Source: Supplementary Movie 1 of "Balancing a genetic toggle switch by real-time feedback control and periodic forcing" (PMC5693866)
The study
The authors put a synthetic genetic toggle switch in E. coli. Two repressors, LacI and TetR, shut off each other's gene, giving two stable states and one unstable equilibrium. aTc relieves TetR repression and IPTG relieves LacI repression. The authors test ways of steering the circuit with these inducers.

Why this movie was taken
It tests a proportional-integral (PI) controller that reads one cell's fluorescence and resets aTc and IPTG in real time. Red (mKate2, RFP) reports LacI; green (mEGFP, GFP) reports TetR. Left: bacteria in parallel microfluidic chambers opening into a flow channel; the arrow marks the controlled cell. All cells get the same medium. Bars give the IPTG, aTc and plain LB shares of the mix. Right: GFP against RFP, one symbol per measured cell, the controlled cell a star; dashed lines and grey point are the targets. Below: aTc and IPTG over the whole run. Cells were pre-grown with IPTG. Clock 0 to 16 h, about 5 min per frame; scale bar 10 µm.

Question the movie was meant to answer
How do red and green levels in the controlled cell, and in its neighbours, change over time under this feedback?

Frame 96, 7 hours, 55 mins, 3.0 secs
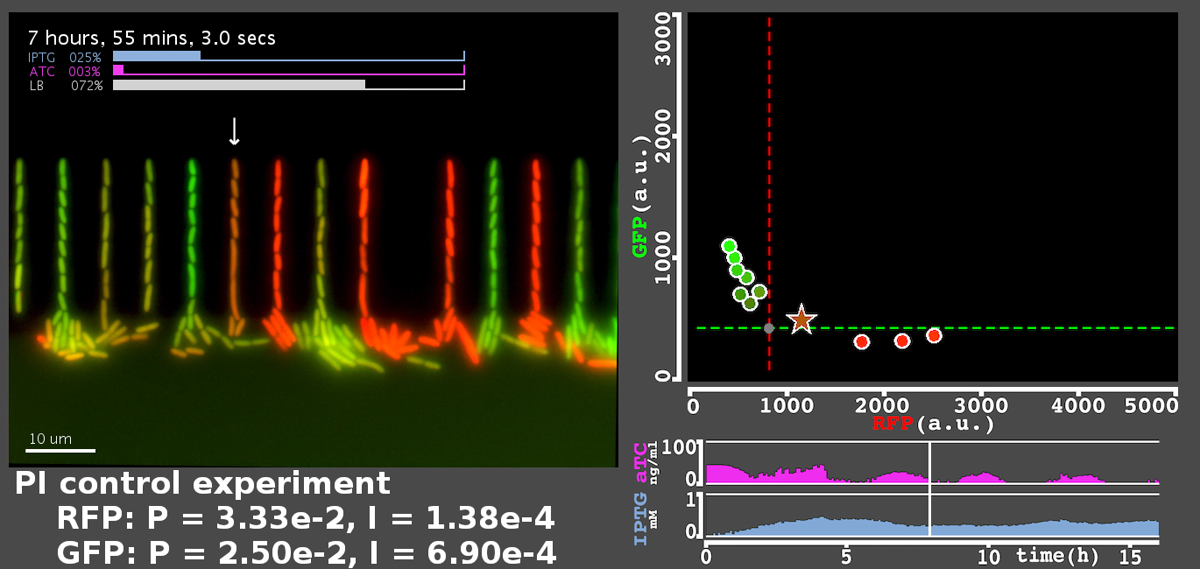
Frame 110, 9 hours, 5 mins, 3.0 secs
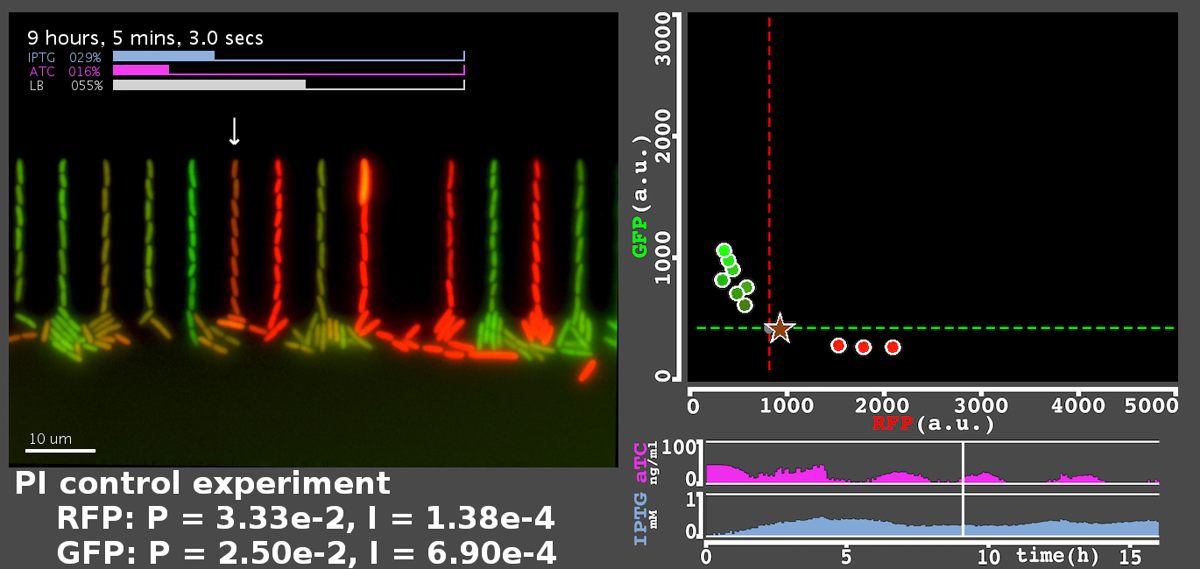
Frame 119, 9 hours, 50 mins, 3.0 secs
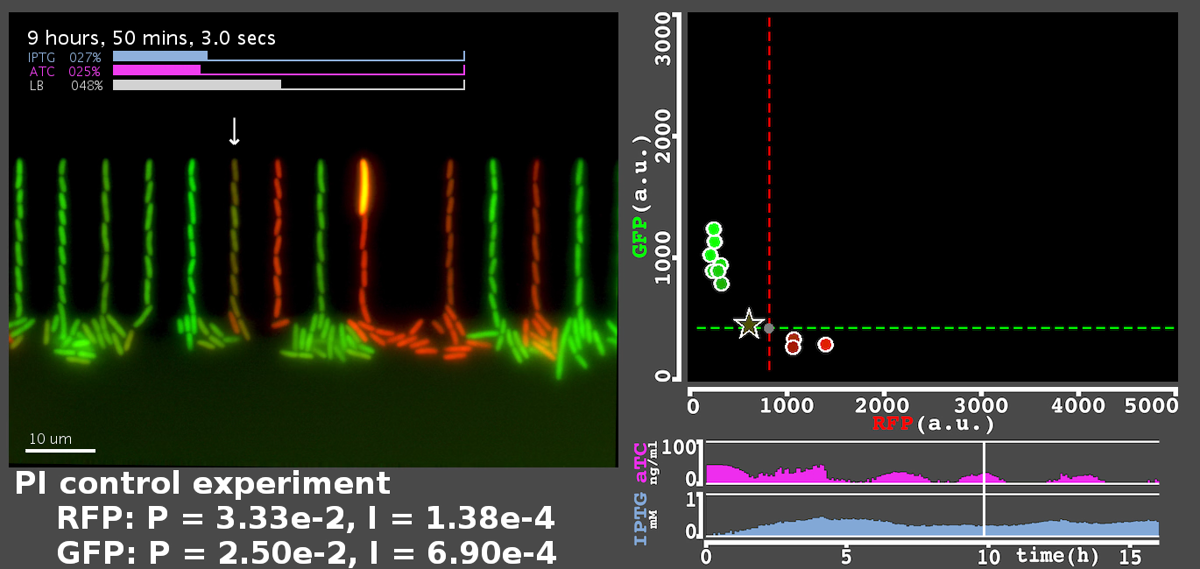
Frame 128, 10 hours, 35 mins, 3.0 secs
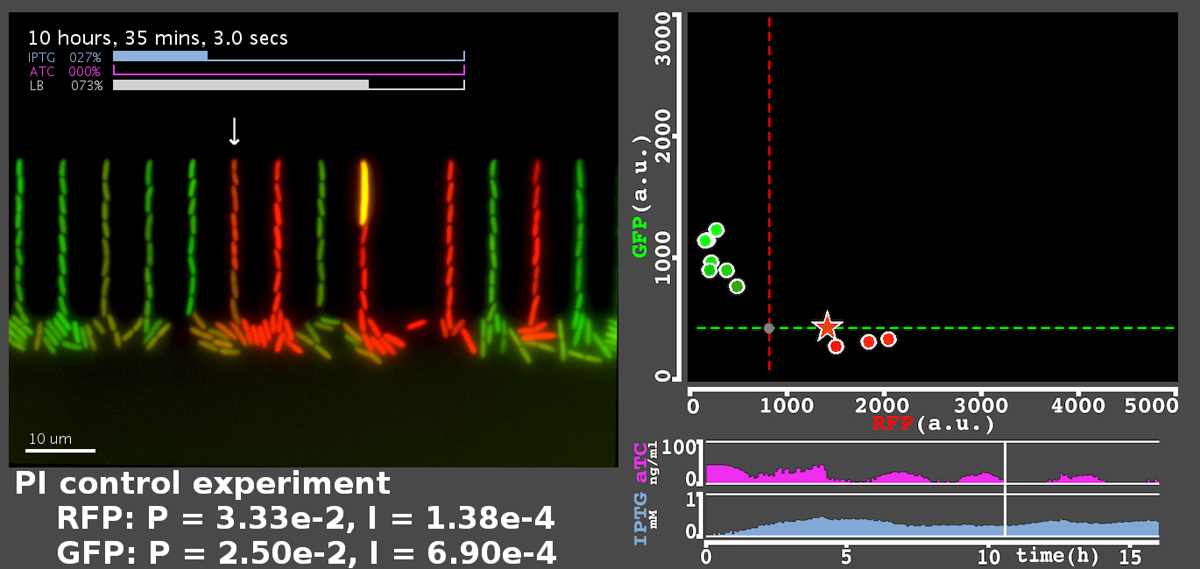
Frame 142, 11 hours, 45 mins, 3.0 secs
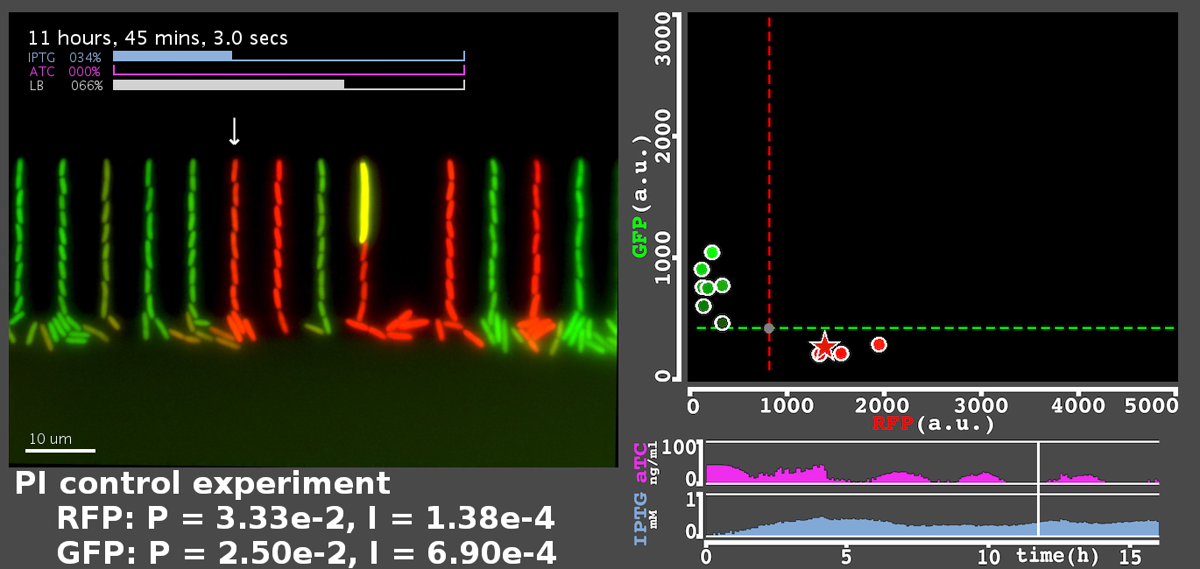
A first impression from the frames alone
The slow-growing cell crosses from LacI-rich to TetR-leaning while its chamber-mates stay LacI-richer. Seen: the cell starts LacI-rich, brightens in both reporters, then shifts steadily toward mEGFP over about 8 h. The cells below it keep cycling with the controlled cell, so aTc pulses that lift LacI in those relatives do not bring the filament back. Inference: slow growth may bias the switch. aTc is given at nanogram-per-millilitre doses and could be titrated by a large undiluted TetR pool, whereas IPTG at up to millimolar doses should greatly outnumber LacI. Accumulated repressor would then blunt aTc more than IPTG. The late mKate2 loss looks compatible with dilution alone, but saturation prevents a firm estimate. Different effects of slow growth on the two promoters, or poorer inducer access at the closed end, are alternatives.

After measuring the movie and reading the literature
Slow-growing filament leaves its siblings' genetic state
A bacterium that almost stopped growing turned from mostly red to mostly green over about eight hours while its siblings in the same chamber stayed redder, but only 2 of 7 slow red cells examined did this, part of the change is the red reporter fading, and the cause is untested.

First, the limits. No movie slows growth at fixed inducers or includes a bleaching control, so cause and mechanism are untested. Of seven slow red-rich cells followed across the movies, two crossed to green and five did not.

The toggle in these cells holds one of two states, red (LacI) or green (TetR). In the main movie one filament does part from its siblings. From about frame 94 it slows to about 0.14/h, against about 1.14/h for ordinary cells, and stops dividing. It brightens in both colours; green then passes display saturation, and its glow suggests about three times the level of ordinary green-state cells (an extrapolation), while red falls. Its siblings keep cycling red with the controlled cell. After the last long aTc pulse, red synthesis in the filament is 0-21 display units/h against about 390 in the siblings.

Two corrections matter. Late red loss is not dilution alone: it runs at 0.31/h against growth of 0.14/h. Cells that hardly grow in the other movies also lose red at 0.2-0.3/h, so red fades by itself, probably by bleaching (inference). Colour ratio in slow cells is a biased readout, and one Movie 2 cell turns green by fading alone. In the main filament total green rises 4.6-5.5-fold, so fading is not the whole story there.

Second, the proposed titration of aTc by TetR does not fit as the first step. In frames 108-130 the filament makes green at four to five times its siblings' rate, while its green level is only near that of ordinary green cells and red is at or just past its peak. Titration could still lock the state later. The authors' model with slow dilution delays the crossing.

Evidence against a full switch: after frame 156 the filament's green synthesis falls to about its siblings' rate, less than half that of green-state chambers. Ordinary escape remains a serious rival, since 8 of 12 normal chambers end green, as Fig. 3b plots.

Movie 2 gives one clear repeat under bang-bang control, with all nine normal chambers ending red. Movie 2 also holds a non-growing cell that stays red; perhaps residual synthesis is needed (inference).

The paper excluded filamented and non-growing cells by rule. The nearest work opened is a model of a growth-rate-controlled toggle. What is left as new is two filmed cells; the deciding test is unsaturated imaging, with bleaching controls, of growth slowed at fixed inducers.

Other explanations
1. aTc titrated by a large TetR pool (first reader): not directly tested. Against it as first cause: green synthesis rises while estimated GFP is 174-281 units, near ordinary green cells (about 200). Still possible as a later lock, and compatible with the absent late red response. About 12% as initiator.
2. Ordinary escape to the TetR state. For: 8 of 12 normally growing chambers are green in the final frame, Fig. 3b plots such escape, the model does it, and 5 of 7 slow cells did not cross. Against: its chamber-mates stayed red-leaning; in Movie 2 the 9 normal chambers end red while x474 is green. About 30%.
3. Red fading plus stable green. Fading is real without growth and suffices for Movie 2 x256. Whether it is bleaching is untested. Against as whole story: total green rose 4.6-5.5-fold. About 13%.
4. Poor inducer access at the closed end. Against: closed-end cells of other chambers respond. About 3%, unless this cell's permeability changed.
5. Saturation or display artefact. Against: red glow and unsaturated core agree late (r=0.90). Green level above 255 remains an extrapolation. About 3%.

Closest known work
Nearest: PMC5712128 (passages opened), a model in which growth rate selects the state of a genetic toggle through ori/ter gene copy. Same: slow growth biases the winner. Differs: theory, chromosomal copy-number mechanism, no inducers or filaments.
PMC9518899 (passages opened): model of growth feedback giving extra toggle states, including slow growth with high expression; proposes mother-machine tests.
PMC10853785 (passages opened): toggles keep memory under growth dilution, unlike self-activation switches.
PMC5693866 (source, passages and figures opened): excludes filaments, constant dilution.
PMC3967935 (search opening only): loads bias switches.
Left as new: two filmed cells, one per controller, that left the red side while siblings or neighbours did not.

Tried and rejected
- First length tracker followed the wrong septum; redone backwards.
- Dilution-only account of late red loss: rejected, 0.31/h against 0.14/h.
- Thicker cell as cause: rejected on late red width.
- Slow dilution in the authors' model as sole cause: it slows the crossing (re-coded by me, without burden, plasmid or titration terms).
- A rule that slow red cells go green: rejected, 5 of 7 did not.
- A lasting green-state synthesis rate in the filament: not supported after frame 156.
- Movie 4 comparison (2 of 2 slow chambers green, 3 of 12 others): too small, and those cells began green.

